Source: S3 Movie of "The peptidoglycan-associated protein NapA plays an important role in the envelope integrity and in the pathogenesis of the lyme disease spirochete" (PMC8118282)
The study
The authors examine NapA, a protein of the Lyme disease bacterium Borrelia burgdorferi, and the bacterium's cell-wall peptidoglycan (PG). They compare PG from a wild-type strain (5A11) and a napA mutant (5A11/napA), each with or without protease treatment ("trypsin"), which removes proteins bound to PG.

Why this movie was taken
It is one of a set testing PG samples and controls on human HL-60 cells differentiated into a neutrophil-like state (dHL-60). Nuclei are stained with Hoechst (blue), over a grey transmitted-light image. In the microfluidic chip, cells are loaded in the central vertical channel; ladder-like migration channels lead to a reservoir on each side. Left is labelled "Media" (control), right "5A11 - T", probably wild-type PG without trypsin. The published caption instead says 5A11/napA PG, 125 µg/mL, so the sample is uncertain. Images every 2 min for 5 h, at 37°C. The scale bar is unlabelled (500 µm in the paper's figure of this device).

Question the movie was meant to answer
Do the cells move when PG is on one side and medium on the other, and if so where, when and how?

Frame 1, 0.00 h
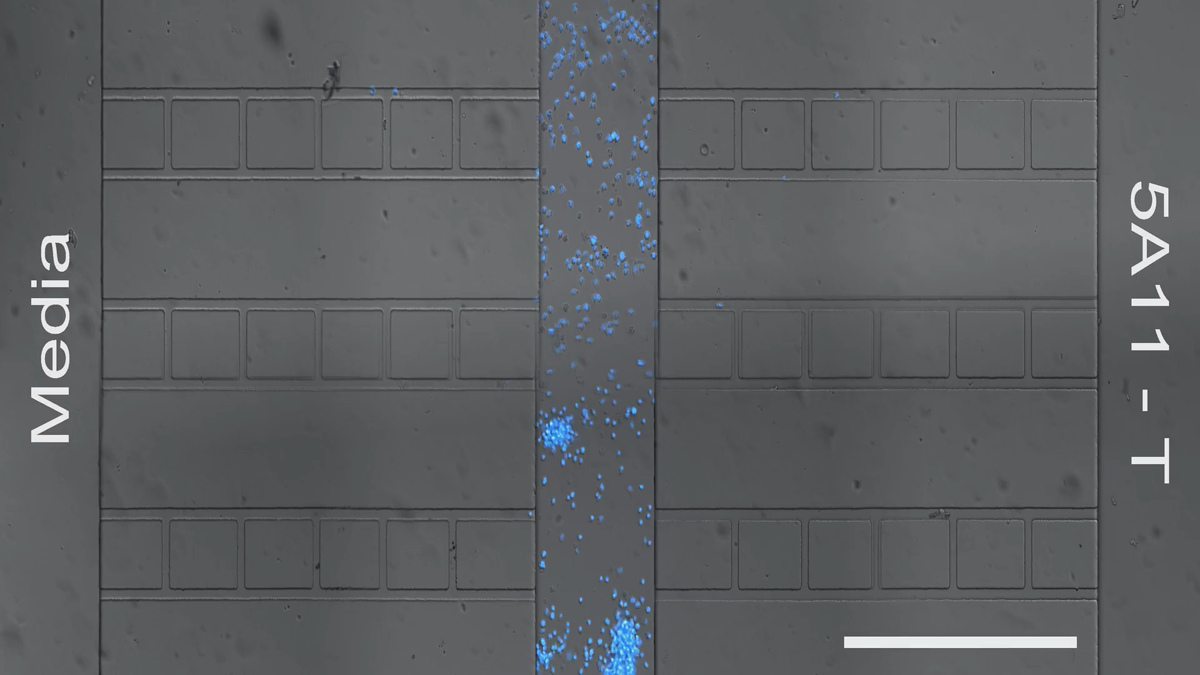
Neutrophil-like dHL-60 cells are waiting between two choices: plain medium on one side and a Borrelia peptidoglycan (PG) sample on the other. Neutrophils are known to read attractant gradients largely through G-protein-coupled receptors, pushing out an actin-rich front toward the source while myosin contracts the rear. They can also recruit one another by releasing signals such as LTB4. In this chip, a cell must leave the loading channel and squeeze along narrow ladder channels, so a bias toward one reservoir would indicate directed migration, while equal entry would suggest random movement. PG fragments can be sensed by innate receptors, and bound NapA may add an attractant signal, but the conflict between label and caption leaves it unclear whether this sample carries NapA.

At the start, Hoechst-stained nuclei lie almost entirely in the central channel, and the cells whose outlines can be made out look compact and rounded, without obvious polarity. Two dense clusters probably reflect uneven loading or cell adhesion; one frame cannot show active swarming. A few cells already sit inside ladders on both sides, probably carried there during loading. The population therefore shows no clear directional commitment yet, and these early entrants must be discounted when judging later migration.

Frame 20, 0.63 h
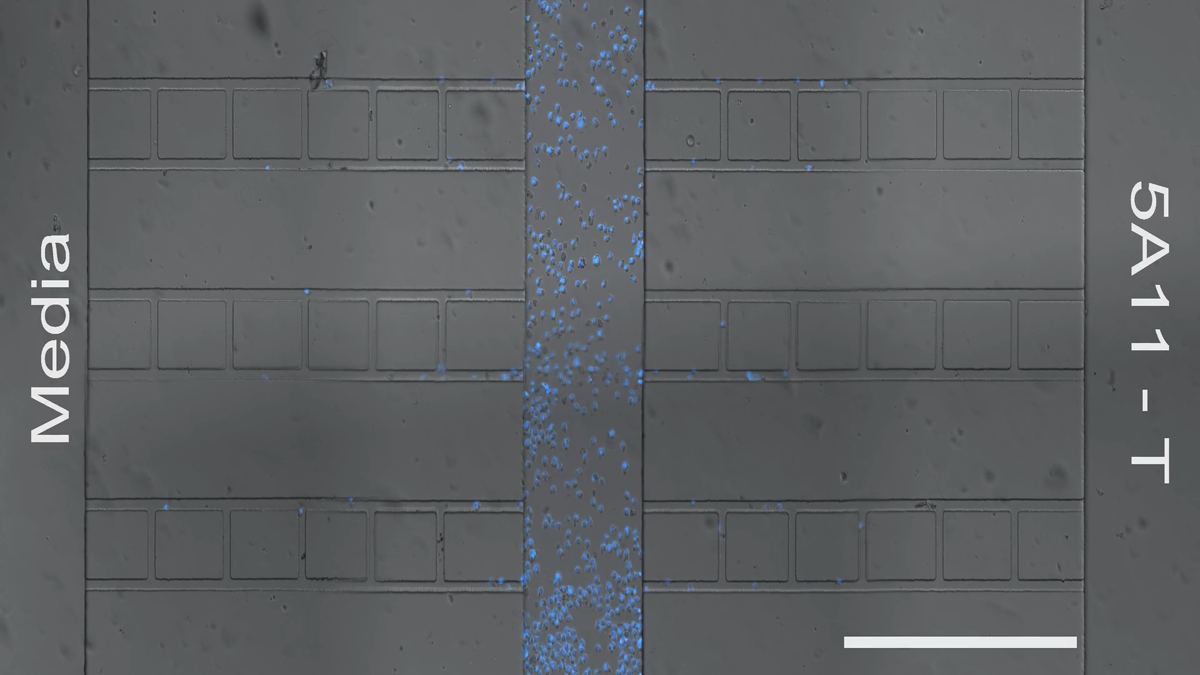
The neutrophil-like cells have become motile and are exploring both directions, without a clear preference for the PG sample. The two dense clusters loosen by about 0.2–0.3 h and then spread along the loading channel, the opposite of the inward recruitment expected of swarming. This supports the earlier reading that uneven loading or adhesion packed them together, though residual flow could help scatter them.

From about 0.2 h, cells enter the ladders in growing numbers, and by 0.63 h each side holds a similar scatter of roughly twenty nuclei. The deepest cell is on the medium side, about four-fifths of the way along, while the leaders on the PG side are near halfway. Some cells turn into cross-rungs. Probably, actin-driven motility is switched on and the narrow walls guide persistent crawling whichever way a cell enters. This fits random migration or chemokinesis, but a PG gradient may still be forming or the cells may respond to it later.

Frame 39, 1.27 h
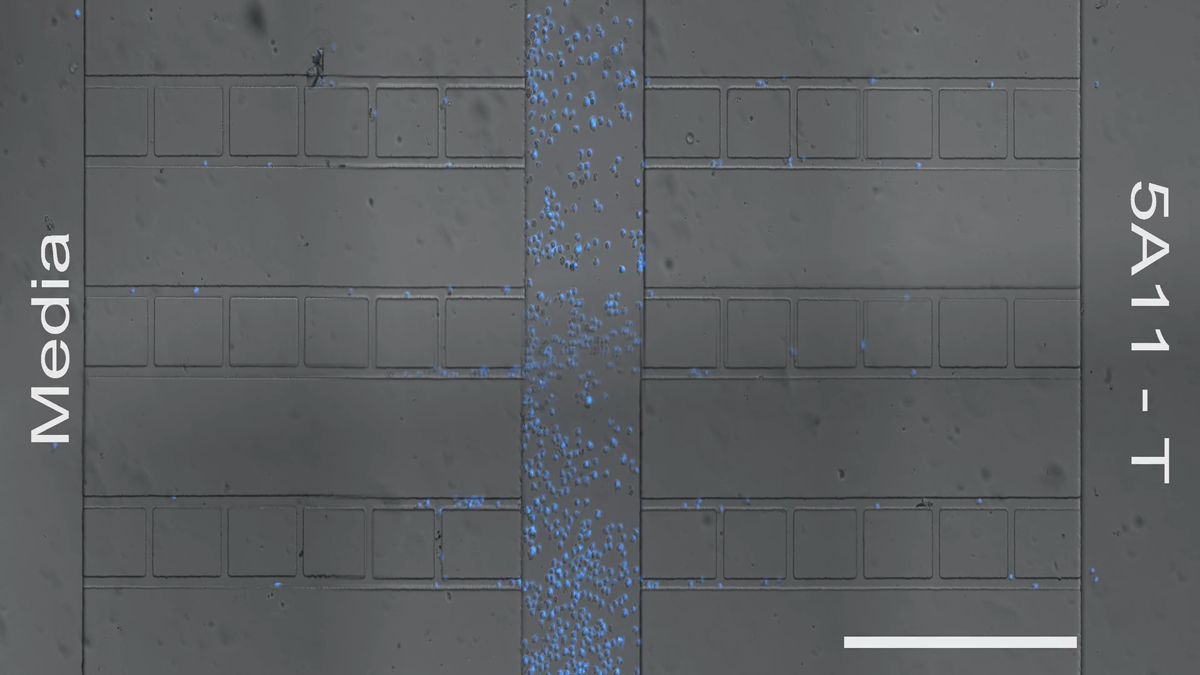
The neutrophil-like cells now show that they can cross the whole ladder, but they do so toward both reservoirs, so the PG sample is still not clearly steering them. The medium-side leader reaches its reservoir first, at about 0.8 h; the first PG-side arrival follows at about 1.05 h. By 1.27 h a few nuclei lie in each reservoir, and PG-side cells have caught up, with slightly more in the outer half of the ladders than on the medium side. That could be an early effect of the gradient, but the numbers are too small to separate from chance.

If the 500 µm scale holds, steady runs go at about 20 µm/min on both sides, so the PG side does not make cells crawl faster. This is plausible for persistent, actin-driven crawling in confinement: dHL-60 cells reach up to about 24 µm/min in other narrow channels (PMC7804120). On the medium side, cells form trains just inside two ladder entrances. Queuing or following is likely; a relay signal such as LTB4 is possible but untested here. Most cells remain in the loading channel, so mass recruitment has not begun.

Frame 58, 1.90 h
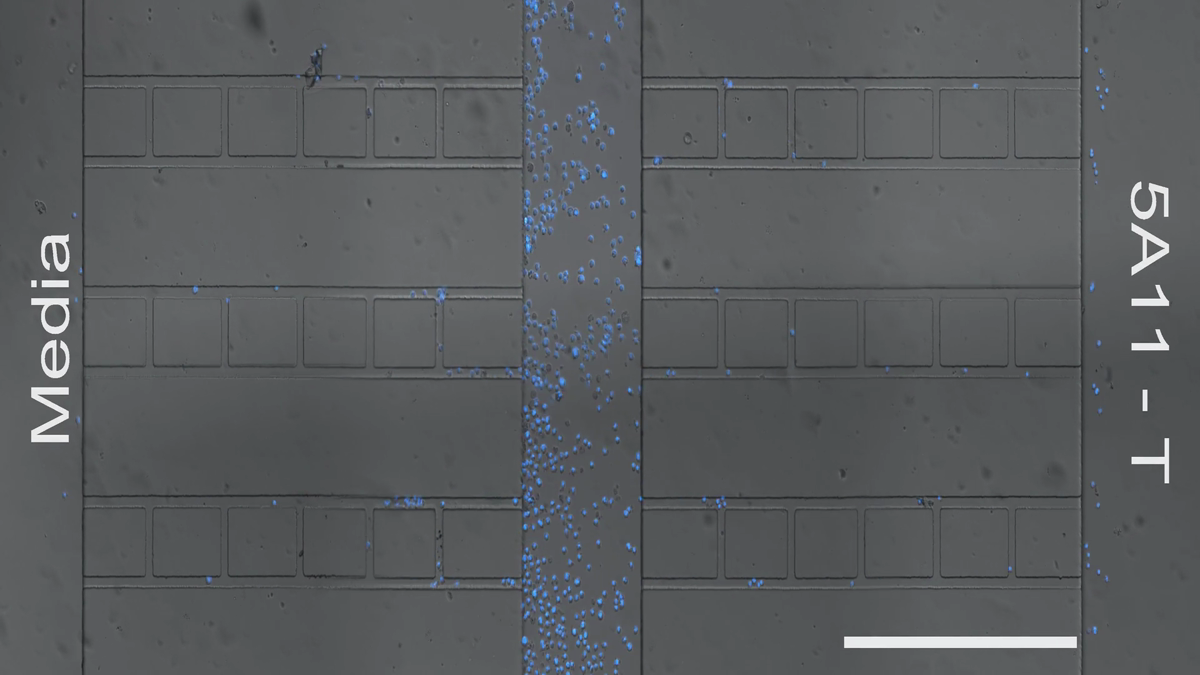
The cells now show the first clear bias in outcome: those that cross toward the PG sample collect in its reservoir. From about 1.6 h, nuclei in the outer PG-side ladders drop out over the reservoir edge, and by 1.90 h just over twenty lie there, mostly near the ladder exits, against about five visible on the medium side. Crawling up a PG gradient would give this, perhaps with retention near the source, but some crossings are too fast for it. In the upper PG-side ladder, three cells run to the exit together at about 1.57–1.63 h, at roughly 80–100 µm/min if the scale holds, several times the earlier crawling speed. Flow toward the PG reservoir probably carries part of this wave.

Fresh entry does not keep pace, so the PG-side ladders thin out. On the medium side, some cells still crawl outward, while others stall or advance slowly in the inner ladders, some bunched together. Crowding, adhesion or a local relay signal could explain this.

Against simple attraction, cells remaining in the loading channel become concentrated along its medium-side wall, leaving the PG-side half sparser. Loss into the PG-side ladders could contribute; flow toward the PG side would not by itself press cells against this wall. The bias therefore applies to completed crossings, not the whole population.

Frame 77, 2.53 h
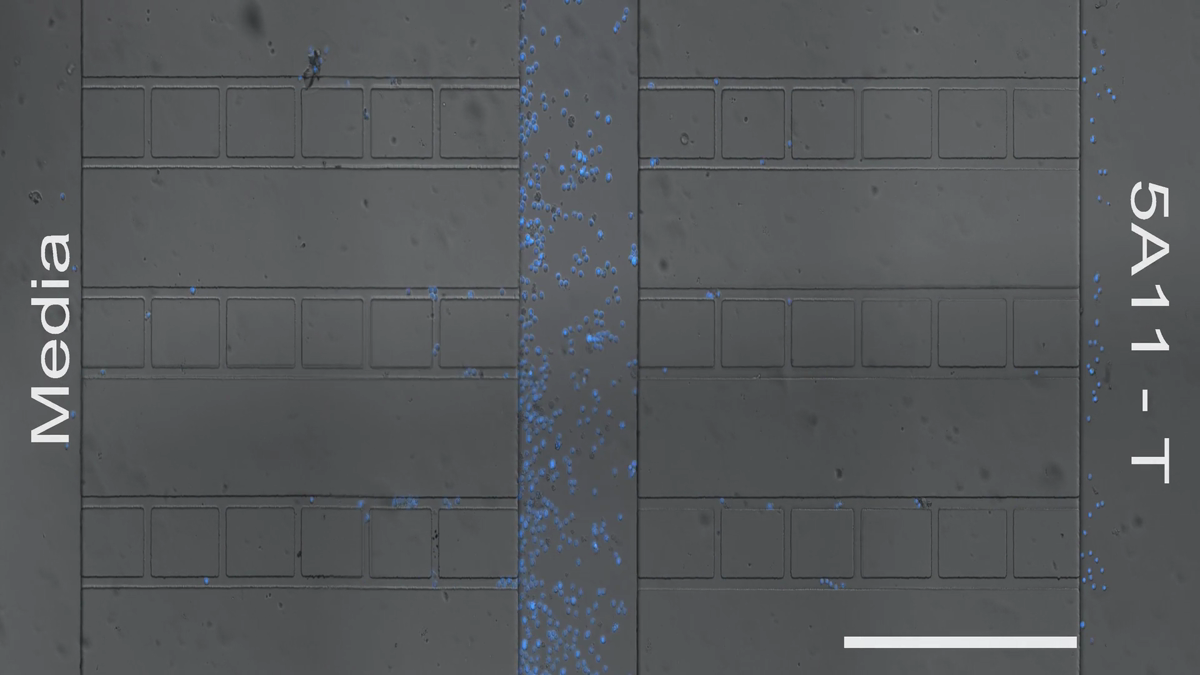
The neutrophil-like cells keep accumulating in the PG reservoir, where the number nearly doubles, from just over twenty to about forty nuclei, still mostly close to the ladder exits; only about four are visible on the medium side. The bias in completed crossings grows, but much of the new arrival may be passive. Between about 2.03 and 2.17 h, two small groups in parallel channels of the lowest PG-side ladder slide toward the reservoir together and then stop together. At the same time, cells in the middle ladder cover nearly 300 µm in one 2-min interval, roughly 140 µm/min at the assumed scale, far beyond crawling. A pulse of flow toward the PG reservoir is the likeliest cause.

Cells that do crawl are not all drawn to PG. In the upper PG-side ladder, one cell turns back before the exit and returns steadily to the loading channel at about 20 µm/min. On the medium side, one cell reaches the end of the middle ladder at about 2.3 h and then reverses toward the channel. Others there, including the bunch in the lowest ladder, barely advance, suggesting weak drive, adhesion or mutual blocking.

Most cells remain in the loading channel, still denser along its medium-side wall. Two small, tighter clumps form within it. Cell–cell adhesion or local LTB4-type signalling might explain them, but they draw in too few cells to call swarming.

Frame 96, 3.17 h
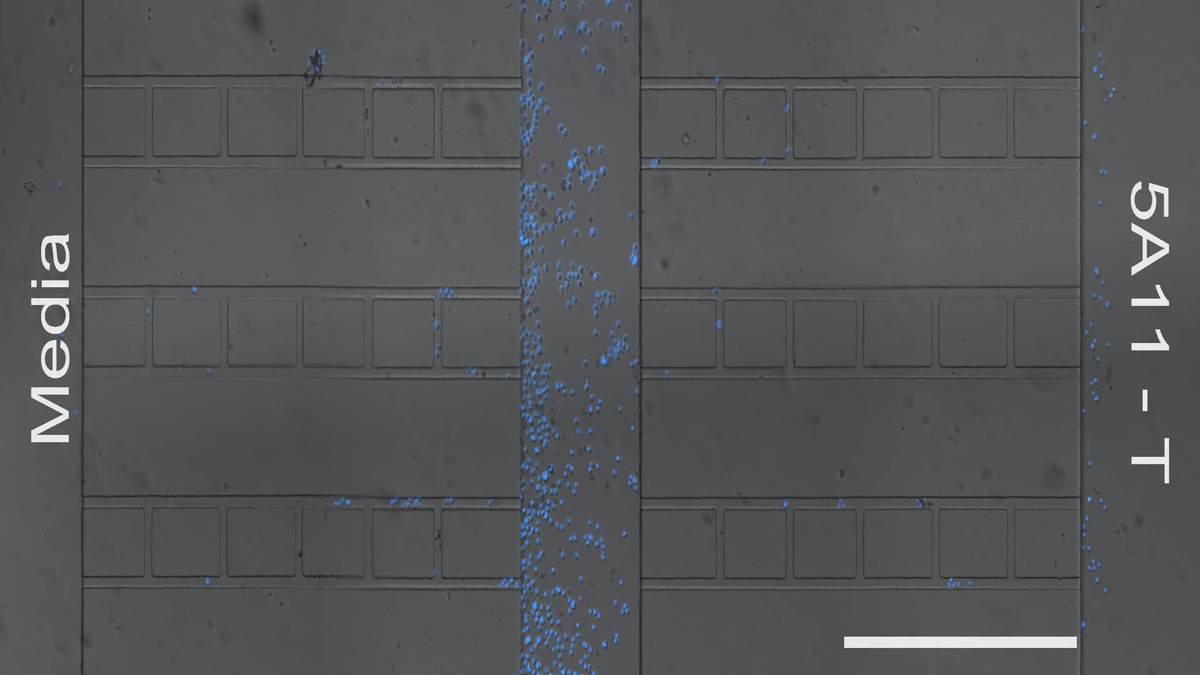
The wave of neutrophil-like cells is spent: the PG reservoir holds its cells but shows no clear net gain, with about forty nuclei as before. They remain close to the ladder exits, which fits slowing or adhesion near the source, though passive trapping is not excluded.

In the lowest PG-side ladder, a tight group of three or four cells first creeps forward at under 10 µm/min. It then moves about 140 µm within a single 2-min interval near 2.85 h and stops dead short of the exit. That leap, roughly 70 µm/min at the assumed scale, is too fast for dHL-60 crawling and keeps the group intact, so the cells were probably carried by a local flow. Cells parked in the parallel channel of the same ladder do not move, perhaps because they adhere. Few cells follow.

On the medium side, a few cells move ahead of the bunch in the lowest ladder, while others stay parked at junctions and rungs. Others head back: the cell that had reached the end of the middle ladder returns at about 5 µm/min, and cells in the upper ladder begin to drift toward the loading channel from about 3.0 h. Delayed attraction to PG or slow flow across the chip could each cause these returns. Most of the population remains in the loading channel, many visibly rounded. One clump there shifts toward the PG side and loosens, further weakening the case for swarming.

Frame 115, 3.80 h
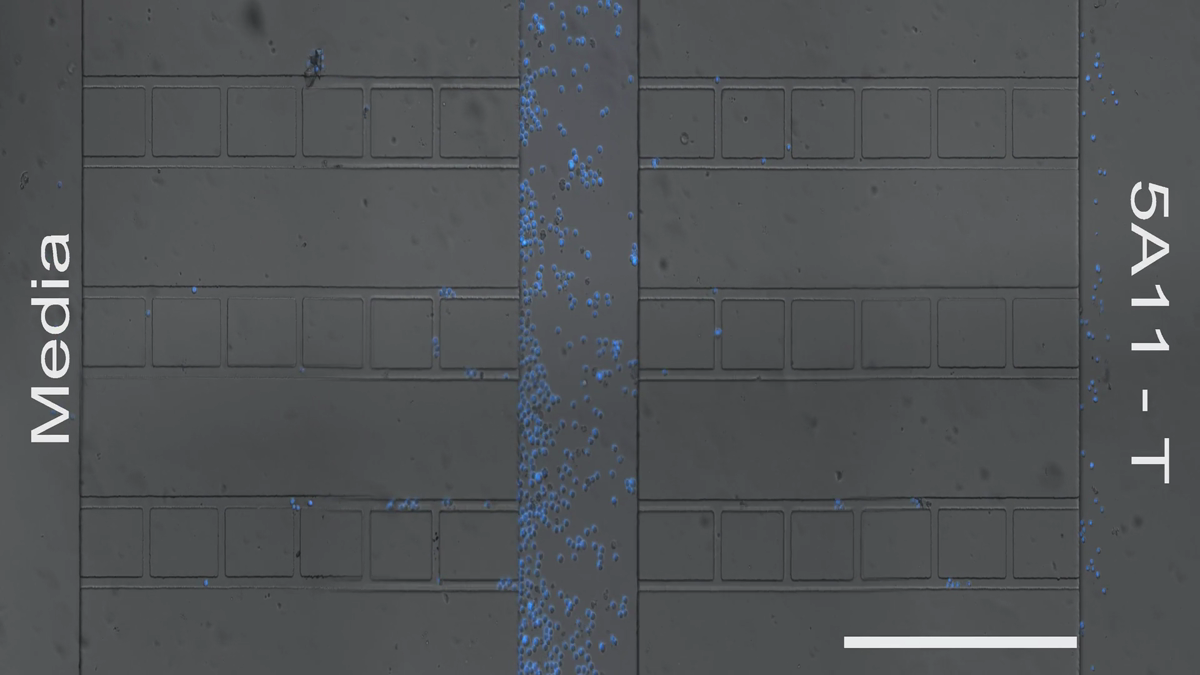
Movement is fading on both sides, and the PG reservoir keeps about forty nuclei close to the ladder exits with almost no replenishment. One late arrival crosses the whole upper PG-side ladder from the loading channel between about 3.5 and 3.73 h. Its even pace of roughly 65–70 µm/min is about three times the early crawling speed, so it was probably carried by flow rather than drawn by attraction.

Most other ladder cells are parked. The tight group in the lowest PG-side ladder stays put short of the exit, which argues against a strong pull still acting there. On the medium side, the small lead group in the lowest ladder advances about 120 µm in a burst between roughly 3.27 and 3.40 h, about 15 µm/min, and then stops, so these cells can still crawl at close to the early pace. Others go the opposite way: a small group in the upper ladder comes back into the loading channel by about 3.65 h, and the lone cell in the middle ladder keeps returning slowly.

The loading channel remains well stocked with mostly rounded cells crowded along its medium-side wall, so cell supply is not limiting. A flattened gradient, receptor desensitisation, adhesion or declining cell health could each explain the stall; stopping on both sides suggests a general loss of motility contributes.

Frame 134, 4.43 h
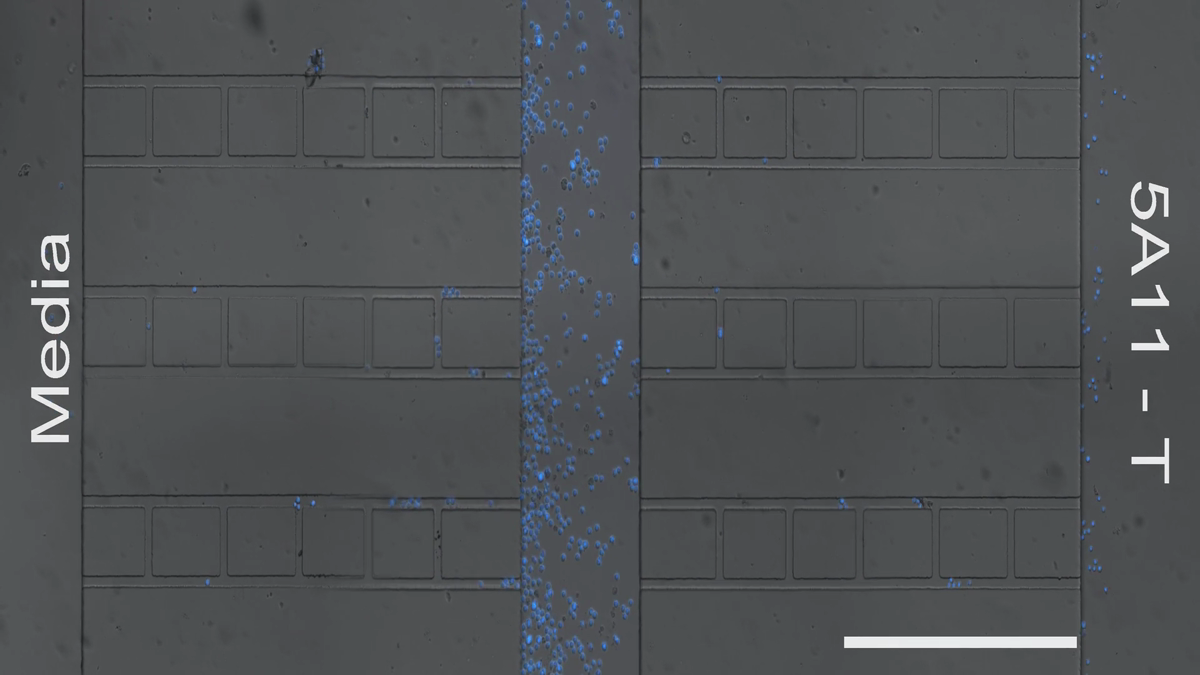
The stall now covers almost the whole neutrophil-like population. The small lead group in the lowest medium-side ladder stays in place, and the tight group in the lowest PG-side ladder remains short of its exit. Two cells are exceptions: in the upper PG-side ladder, one travels from near the loading channel to the reservoir edge between about 3.83 and 4.07 h, and a second reaches it by about 4.23 h. They move evenly at roughly 60 and 50 µm/min if the scale holds, well above the early crawling speed, so slow flow toward the PG reservoir probably carries loosely attached cells while their neighbours stay anchored.

On the medium side, the few cells that still move all head toward the loading channel. The lone cell in the middle ladder pauses, then resumes its return at about 8 µm/min from 4.15 h, and another in the upper ladder starts back at about 4.2 h. These speeds are compatible with crawling, but the shared direction also fits the same flow.

The PG reservoir keeps about forty nuclei near the exits, but with cells parked everywhere, this late retention no longer supports attraction. In the loading channel, cells only shuffle locally and many remain rounded. A flattened gradient alone need not stop random crawling, so adhesion, exhaustion or stress from repeated Hoechst excitation may contribute.

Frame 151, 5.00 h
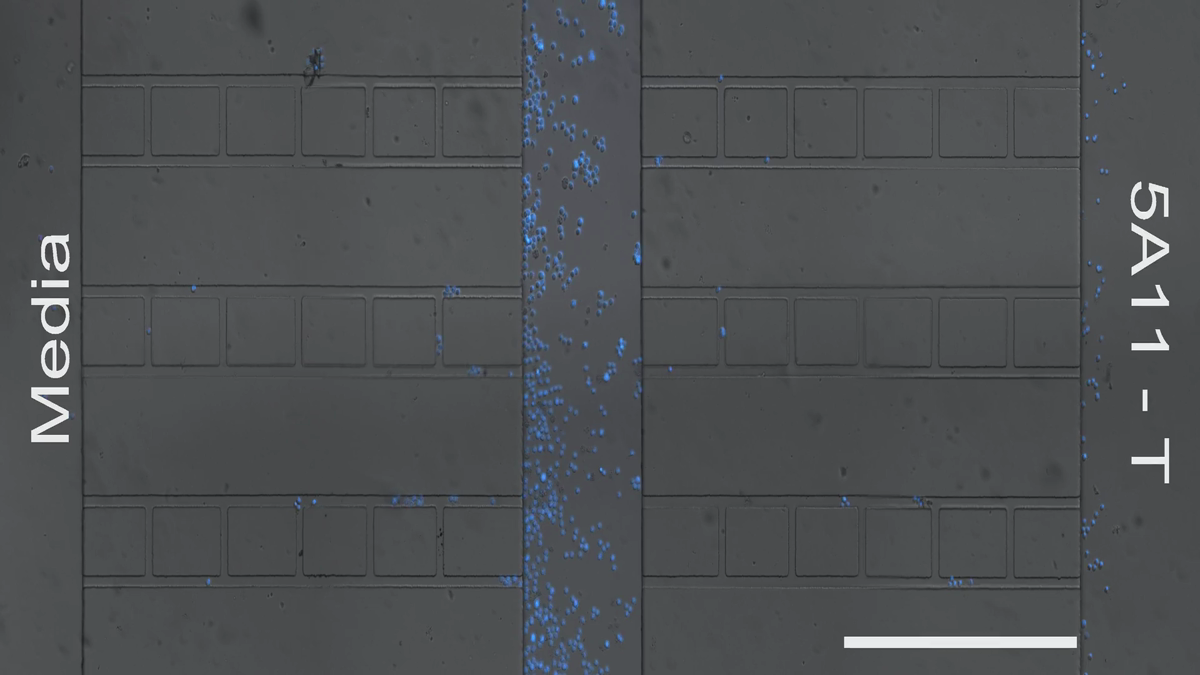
The neutrophil-like cells end the run in near-complete arrest. Over these 34 minutes, the groups in the lowest ladders on both sides stay put, as do the three-cell cluster in the middle medium-side ladder and the cells parked on rungs. I see no new crossing into either reservoir, and the PG reservoir keeps about forty nuclei. The last clear movements are all on the medium side and toward the loading channel: one cell in the upper ladder re-enters the channel at about 4.55 h, and the lone cell in the middle ladder comes back to those parked near its entrance by about 4.85 h. Most cells in the loading channel remain rounded and only jostle locally. Nuclei stay compact, with no obvious spread of Hoechst-stained DNA, so there is no sign of widespread NET-like release, but cell health cannot be judged at this scale.

Overall, the cells first explored both sides evenly, then a small subset crossed and collected mainly in the PG reservoir between about 1.6 and 2.5 h, before motility failed generally. That fits modest, transient attraction, but several cells crossed too fast for crawling, so flow toward the PG side probably contributed. Most cells never left. Since the sample identity is uncertain, this movie alone cannot assign the bias to PG or to bound NapA.

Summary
Neutrophil-like dHL-60 cells crawl, probably with an actin-rich front and contracting rear, through narrow ladders that guide them in whichever direction they enter. At 0 h, nearly all sit in the loading channel, partly in two dense clusters. These loosen by about 0.3 h, and by 0.63 h similar numbers have entered the ladders on both sides. By 1.27 h a few have crossed each way, the first on the medium side at about 0.8 h. From about 1.6 h cells emerge on the PG side as a wave: just over twenty nuclei lie in that reservoir at 1.90 h and about forty at 2.53 h, all near the exits, with little change afterwards. Only about five or fewer are visible in the medium reservoir. Some PG-ward crossings are too fast for crawling, and after about 2.3 h several medium-side cells turn back toward the loading channel. Motility fades on both sides, leaving near-complete arrest by 5 h. Most cells never leave the loading channel, so no mass recruitment or sustained swarming develops.

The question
The movie answers partly. The cells move: early entry is even (about 25 nuclei per side at 0.63 h) and steady runs are about 20 µm/min both ways if the scale holds. Completed crossings then favour the PG sample, mainly between 1.6 and 2.5 h. The study's medium-versus-medium run shows neither side accumulating cells, whereas its fMLP run shows what strong attraction looks like: about seventy nuclei against four in the ladders already at 0.63 h. This PG run lacks that early entry bias. Its wave fits modest, transient attraction or retention, but PG-ward steps of 50–140 µm/min point to flow as a contributor; dHL-60 cells reach up to about 24 µm/min in other narrow channels (PMC7804120). The sample is also uncertain: the sister movie captioned wild-type PG is labelled 5A11/napA - T, so labels or captions appear exchanged between the two. The movie cannot say whether PG or bound NapA is responsible.

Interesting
First, cells move toward the PG reservoir in fast, shared steps: three in the upper ladder at about 1.6 h, groups in the lowest and middle ladders at 2.03–2.17 h, and one group leaping about 140 µm near 2.85 h. The speed and synchrony are clear; flow is the likely cause but is not seen directly. Tracer beads and swapped reservoirs would separate flow from attraction.

Second, cells left in the loading channel crowd along its medium-side wall, clearly by 1.9 h, away from the PG sample. The medium-only run also ends with cells crowded along one wall, so this need not mean repulsion by PG. Chip tilt or slow drift are possible; rotating the chip would test them.

Third, motility fails on both sides while cells remain plentiful. The medium-only and fMLP runs also fall nearly still, so the arrest is not specific to this PG. Adhesion, exhaustion or Hoechst phototoxicity may contribute. Dimmer imaging, a viability dye and late addition of fMLP, a known neutrophil attractant, would test whether cells can still respond.

